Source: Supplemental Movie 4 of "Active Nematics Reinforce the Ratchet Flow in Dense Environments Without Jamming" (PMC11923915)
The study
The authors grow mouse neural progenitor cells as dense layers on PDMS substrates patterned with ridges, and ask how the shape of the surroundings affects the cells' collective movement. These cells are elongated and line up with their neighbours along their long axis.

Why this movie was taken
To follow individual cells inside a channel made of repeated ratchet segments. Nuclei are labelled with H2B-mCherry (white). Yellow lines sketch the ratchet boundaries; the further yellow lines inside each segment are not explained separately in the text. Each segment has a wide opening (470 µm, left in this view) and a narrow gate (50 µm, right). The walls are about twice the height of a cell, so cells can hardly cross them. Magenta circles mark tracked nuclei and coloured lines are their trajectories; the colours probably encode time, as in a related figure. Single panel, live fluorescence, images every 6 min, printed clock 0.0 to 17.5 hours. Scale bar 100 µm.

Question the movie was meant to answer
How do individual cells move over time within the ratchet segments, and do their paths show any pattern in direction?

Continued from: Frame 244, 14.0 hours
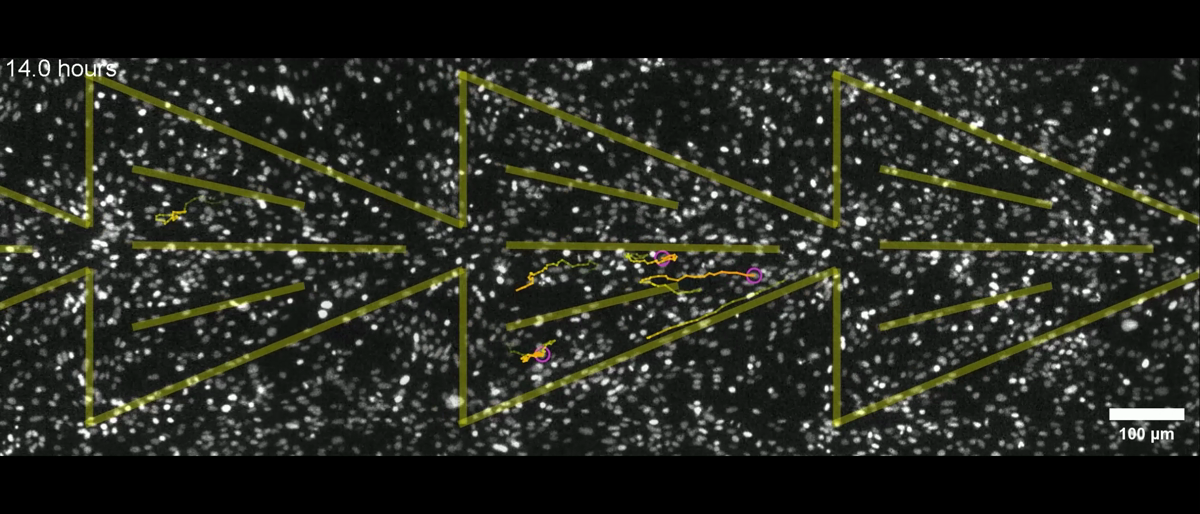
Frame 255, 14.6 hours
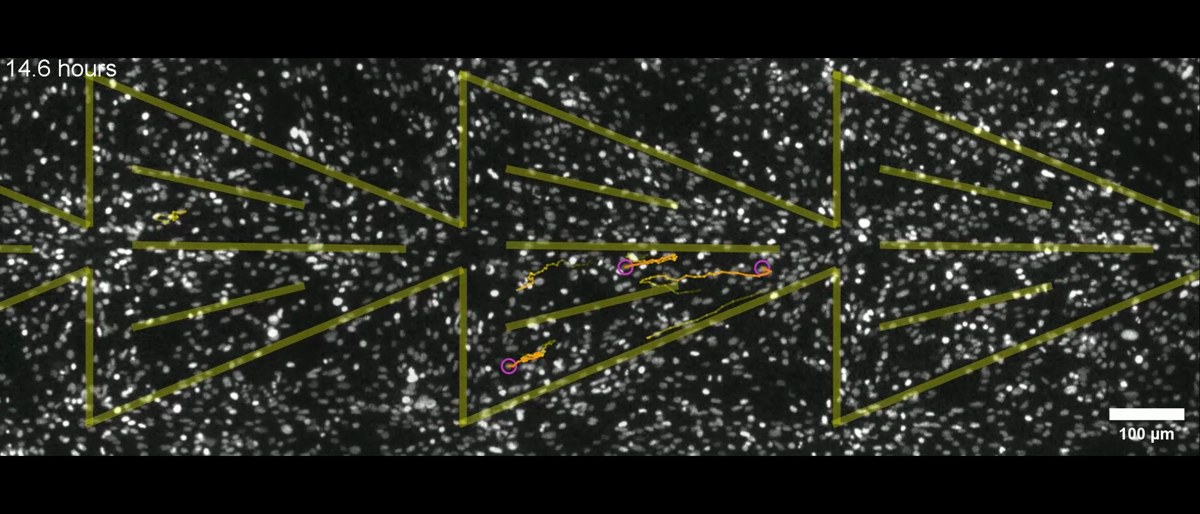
The tracked progenitors now swing toward the wide end: two of three run that way, and the third reverses before its gate. The surrounding layer does not, since about 55% of clear nuclear steps in the channel stay gateward, a drift near 5 µm/h. The midline cell's slow slip becomes a committed run of about 50 µm (~80 µm/h) along the ridge. The cell below the lower inner ridge abandons its brief gateward turn and goes about 50 µm wideward, nearly parallel to the outer wall and past its earlier turning point. Its last reversal was thus a short excursion, probably before polarity settled.

The leading cell gains about 20 µm, then backs up roughly 10 µm beside the midline's tip, nearly 90 µm short of the gate. Several tracked cells have now turned in this approach region, which may reflect crowding or converging alignment, but others elsewhere turn just as readily.

The wideward runs overlap in time, yet the cells lie on opposite sides of an inner ridge and the third starts later, so coordination is unproven. No tracked cell crosses a gate.

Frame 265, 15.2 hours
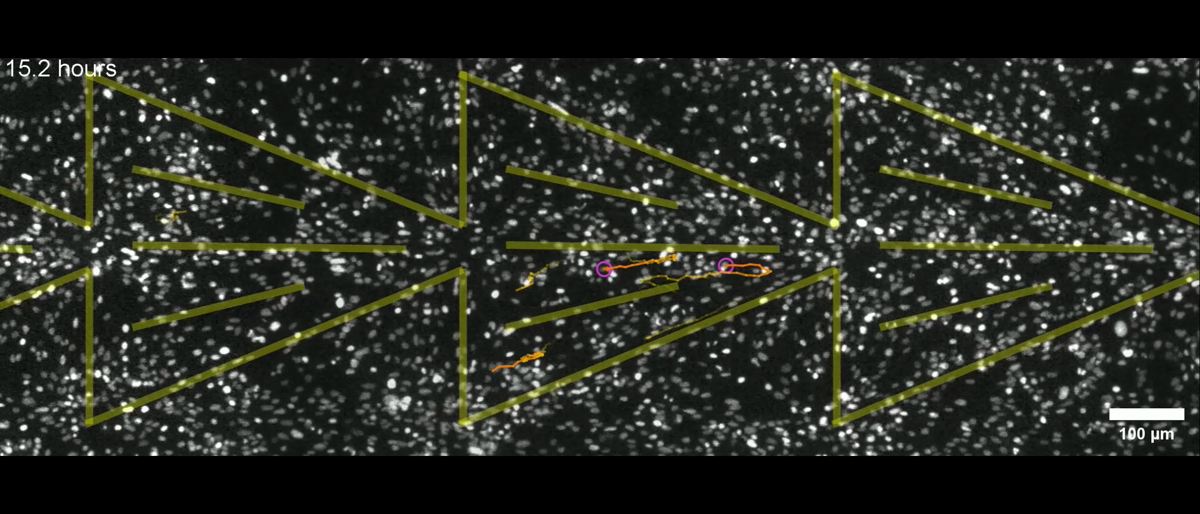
All three remaining tracked progenitors now head for the wide end, so the middle segment's taper is not holding them on a gateward course. The leading cell's small backward step becomes a committed retreat of about 50 µm (~80 µm/h), leaving it nearly 150 µm from the gate. It returns along the midline, roughly a cell's width from its outgoing path, so it may have made a tight turn between neighbours or swapped front and rear and then been shifted sideways; without a polarity marker these look alike.

The midline cell continues wideward but slows to about 45 µm/h, covering nearly 30 µm. The cell below the lower inner line adds about 20 µm within 0.2 h before its track ends near the wide end, its later direction unknown.

The shared direction could reflect local coupling, but the two midline-side cells are over 150 µm apart and reversed at different times, so independent switching fits equally well. No tracked cell crosses a gate, and with two tracks left, this wideward interval cannot define a bias.

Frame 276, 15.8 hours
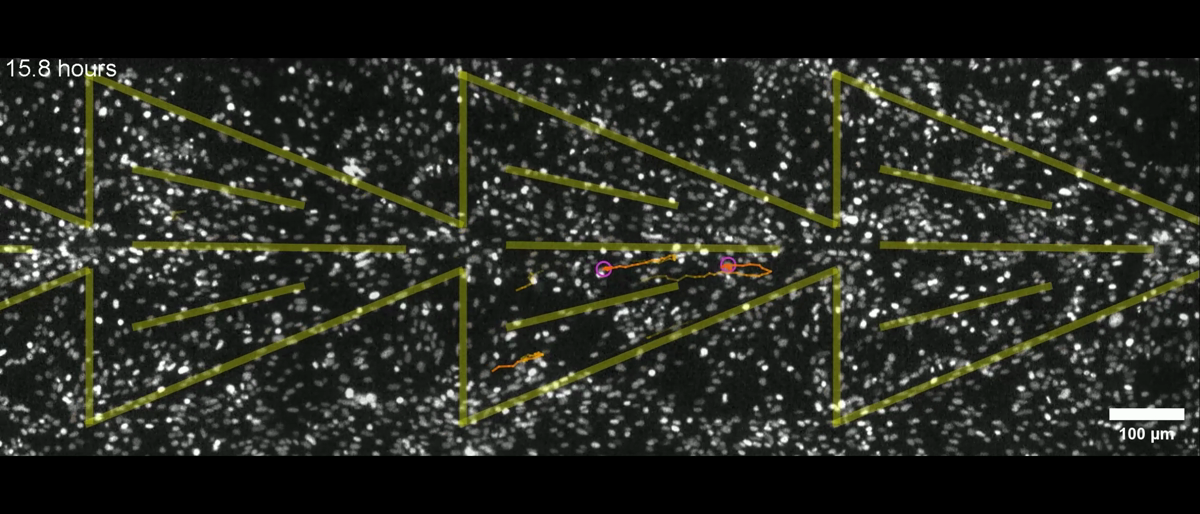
Both remaining tracked progenitors stop their wideward runs and hold position, so the joint retreat was short-lived. Beside the middle segment's midline, each shifts only about 5–10 µm back and forth and ends within a few micrometres of where it began, the leading one still nearly 150 µm from its gate. In earlier intervals, stalls often came before a reversal but sometimes before a renewed run, so this is probably unsettled front-rear polarity or temporary blocking by neighbours; the next direction cannot be predicted. The two pause together more than 150 µm apart, but two cells cannot show coordination. The layer's gateward drift is also weak now, about 3 µm/h and barely above its frame-to-frame scatter.

The surrounding layer keeps rearranging. At the gate into the first segment, untracked nuclei crowd the approach and the opening itself, at densities roughly 40–50% above those of the first 14 hours, while nuclei just beyond stay about as sparse as before. That fits local crowding where the channel narrows, one candidate cause of turning near gates, but density alone does not reveal net flux. No tracked cell crosses a gate.

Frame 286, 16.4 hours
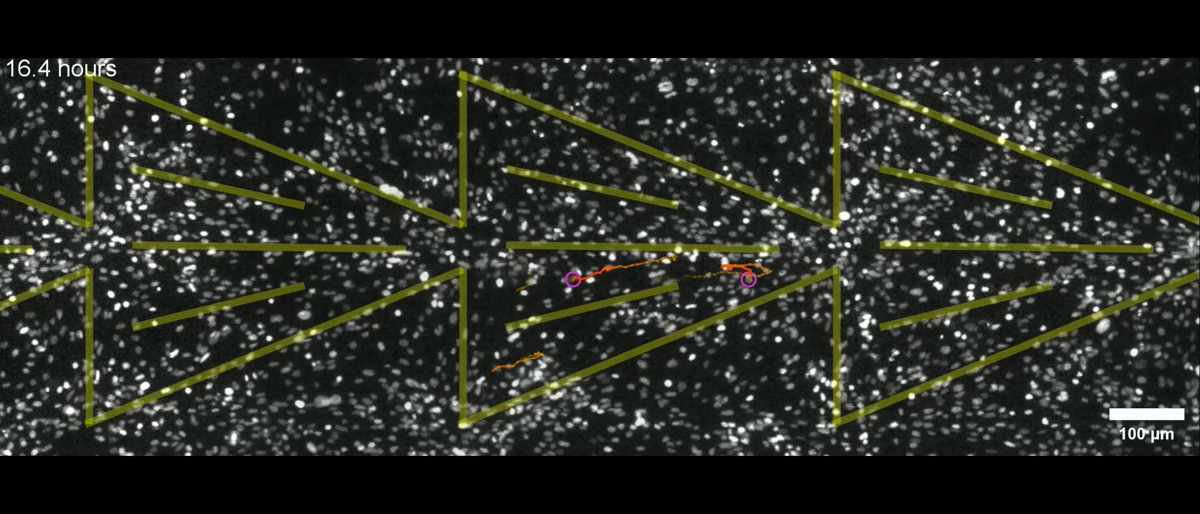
The two tracked progenitors leave their pause in opposite directions, so a stall does not predict what follows. The midline cell resumes its wideward run, covering about 45 µm (~70 µm/h). The leading cell, after a hesitant start, reverses and gains about 30 µm gateward. It then stops roughly 115 µm short of the gate and shifts sideways, away from the midline. Their parting weakens the idea that coordination caused their shared pause and suits independent repolarization, although local blocking could also delay either cell.

Beside the first segment's lower outer wall, an untracked cell with a bright nucleus runs about 70 µm gateward (~115 µm/h), staying parallel to the wall. This again shows guidance along the boundary, but one conspicuous cell says nothing about net flux. Nuclei at that gate are now spread more evenly into the opening, so the earlier upstream packing was probably transient rather than a lasting jam.

No tracked cell crosses a gate, and two opposing tracks show no shared direction.

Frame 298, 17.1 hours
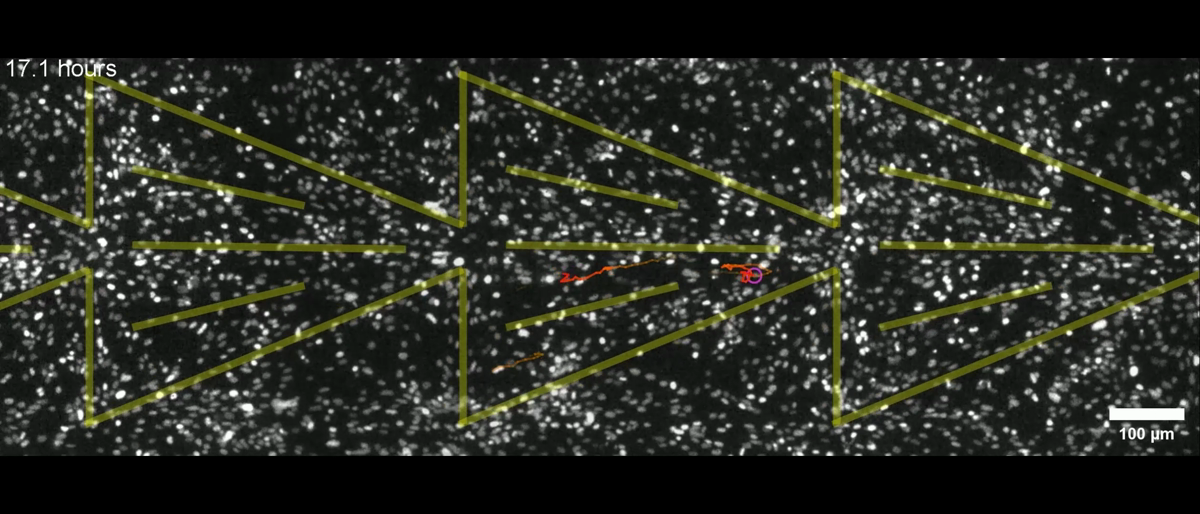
Neither tracked progenitor commits to a run, so both are again in the dithering phase that separates runs. The midline cell's wideward run fades: it creeps another 15 µm or so over about 0.3 h, turns and gains back roughly 10 µm gateward while sidestepping toward the midline, then slips wideward again before its track ends. The leading cell slips about 10 µm wideward, also edging back toward the midline, then recovers nearly 20 µm gateward. Its net gain is only a few micrometres, leaving it about 110 µm from the gate. These small shifts probably reflect unsettled front-rear polarity, with neighbours jostling the cells sideways, though neither is visible.

Untracked cells keep travelling. The bright nucleus that had followed the first segment's lower outer wall goes on about 45 µm and reaches that segment's gate. A large bright nucleus or clump at the upper outer wall travels about 65 µm in the same direction (~95 µm/h), parallel to the wall and apparently along its outer side. Walls may thus guide cells from either side. No tracked cell crosses a gate, but nuclei across the channel still drift gateward at about 4 µm/h.

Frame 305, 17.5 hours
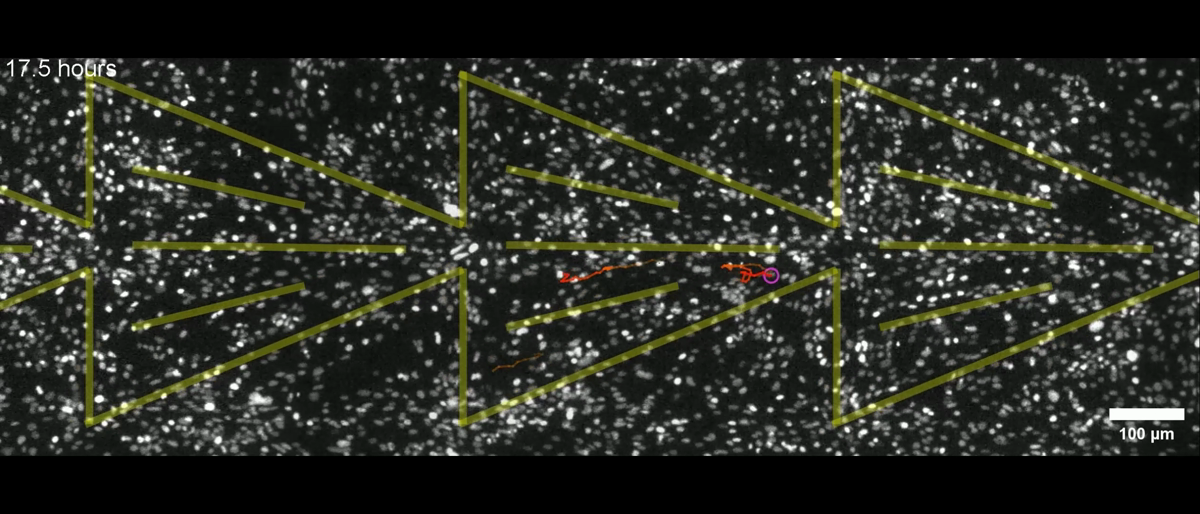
The last tracked progenitor is advancing again at the end, but slowly: it steps about 13 µm gateward, then creeps roughly 10 µm over 0.3 h. It stops beside the middle segment's midline tip, about 90 µm short of the gate, near its earlier turning point. Its polarity may be settling gateward, or neighbours may be slowing it.

Gates carry untracked cells both ways. The bright nucleus that had followed the first segment's lower wall passes its gate toward the middle segment, ending just beyond it. At the gate into the first segment, a bright nucleus or small clump slips about 25 µm wideward, back through the opening. The bright clump at the first segment's outer wall moves about 25 µm into the corner outside the gate, supporting a path along the wall's outer side.

Over 17.5 hours, the ridges set an axis that cells travel both ways, with frequent, mostly independent reversals. Beneath this, the channel's nuclei keep a small gateward surplus, about 56% of clear steps and at least 5 µm/h on average, while nuclei in most of the walled pockets outside show almost none. The ratchet thus biases a reversing crowd rather than steering each cell.

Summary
Neural progenitors crawl within a dense layer whose boundaries set an axis but lock no cell's direction. Cells follow the outer walls, midlines and inner ridges both ways, alternating runs, pauses and reversals. By 2.2 hours, 11 of 13 tracked cells had moved gateward and two had passed gates; a third crossed at about 6.8 hours. The few tracks then swung repeatedly: wideward by 7.9, gateward by 10.3, wideward by 12.5, when one track ran about 155 µm along the outer wall (over 120 µm/h), the fastest, though a possible identity swap clouds its start. At 15.2 hours all three remaining tracked cells were heading wideward; by 16.4 the last two had parted. Beneath these swings, nuclei throughout the channel drifted gateward in every interval, most strongly in the first 2.2 hours. Opposed neighbours and unsynchronised reversals argue against one flowing sheet. Switching probably reflects front-rear repolarization, but polarity, cell bodies and contacts are unlabelled.

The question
Individual cells move along locally guided axes, in both directions, with frequent reversals (6.8, 12.5 and 15.2 hours). Their paths carry a weak gateward bias. About 56% of clear nuclear steps in the channel are gateward, and step speeds are nearly equal (53 against 50 µm/h), so the bias lies mainly in how often cells go each way. The mean drift is at least 5 µm/h; linking crowded nuclei underestimates it. It strengthens toward the gates, where linked crossings run about two to one gateward, though nearly balanced at the gate into the first segment. Nuclei in most of the walled pockets outside show almost no drift, and the walls stay in place, so this is not stage movement. The tracked cells agree: ten of 13 end gateward of their start, averaging about 11 µm/h. One movie cannot show that taper is the cause; a straight or reversed channel is needed. In other cells, asymmetric arrowhead ridges bias otherwise bidirectional migration toward the tip (PMC12470623).

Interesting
1. Cells seem to reverse in two ways: some retrace their paths (11.3 hours), whereas one curved around an inner ridge's tip (10.3–11.3). Looser guidance may permit steering, while confinement favours front-rear swapping. Sure of the curved path, less sure of one retracing track, unsure of the mechanism. Test with membrane, centrosome and Rac-activity reporters.

2. Several cells turned before gates (3.9, 7.9, 11.3 and 14.6 hours), and nuclei are about a quarter denser there than elsewhere in the channel. Crowding or converging alignment could promote reversal, yet net drift is strongest there, so the gate region does not simply repel cells. Low confidence in the cause. Track all nuclei over hours, map reversal rate against density and position, and vary gate width.

3. Opposing cells passed without turning, their nuclei about 25–30 µm apart (9.3 hours), and about 40% of moving neighbours within 20 µm step oppositely. Contact may not always trigger repulsion. Fairly sure of the passing; actual contact is unseen, and at 5.2 hours a ridge lay between the pair. Label membranes sparsely, score reversals after contact, and perturb N-cadherin or Eph–ephrin signalling.

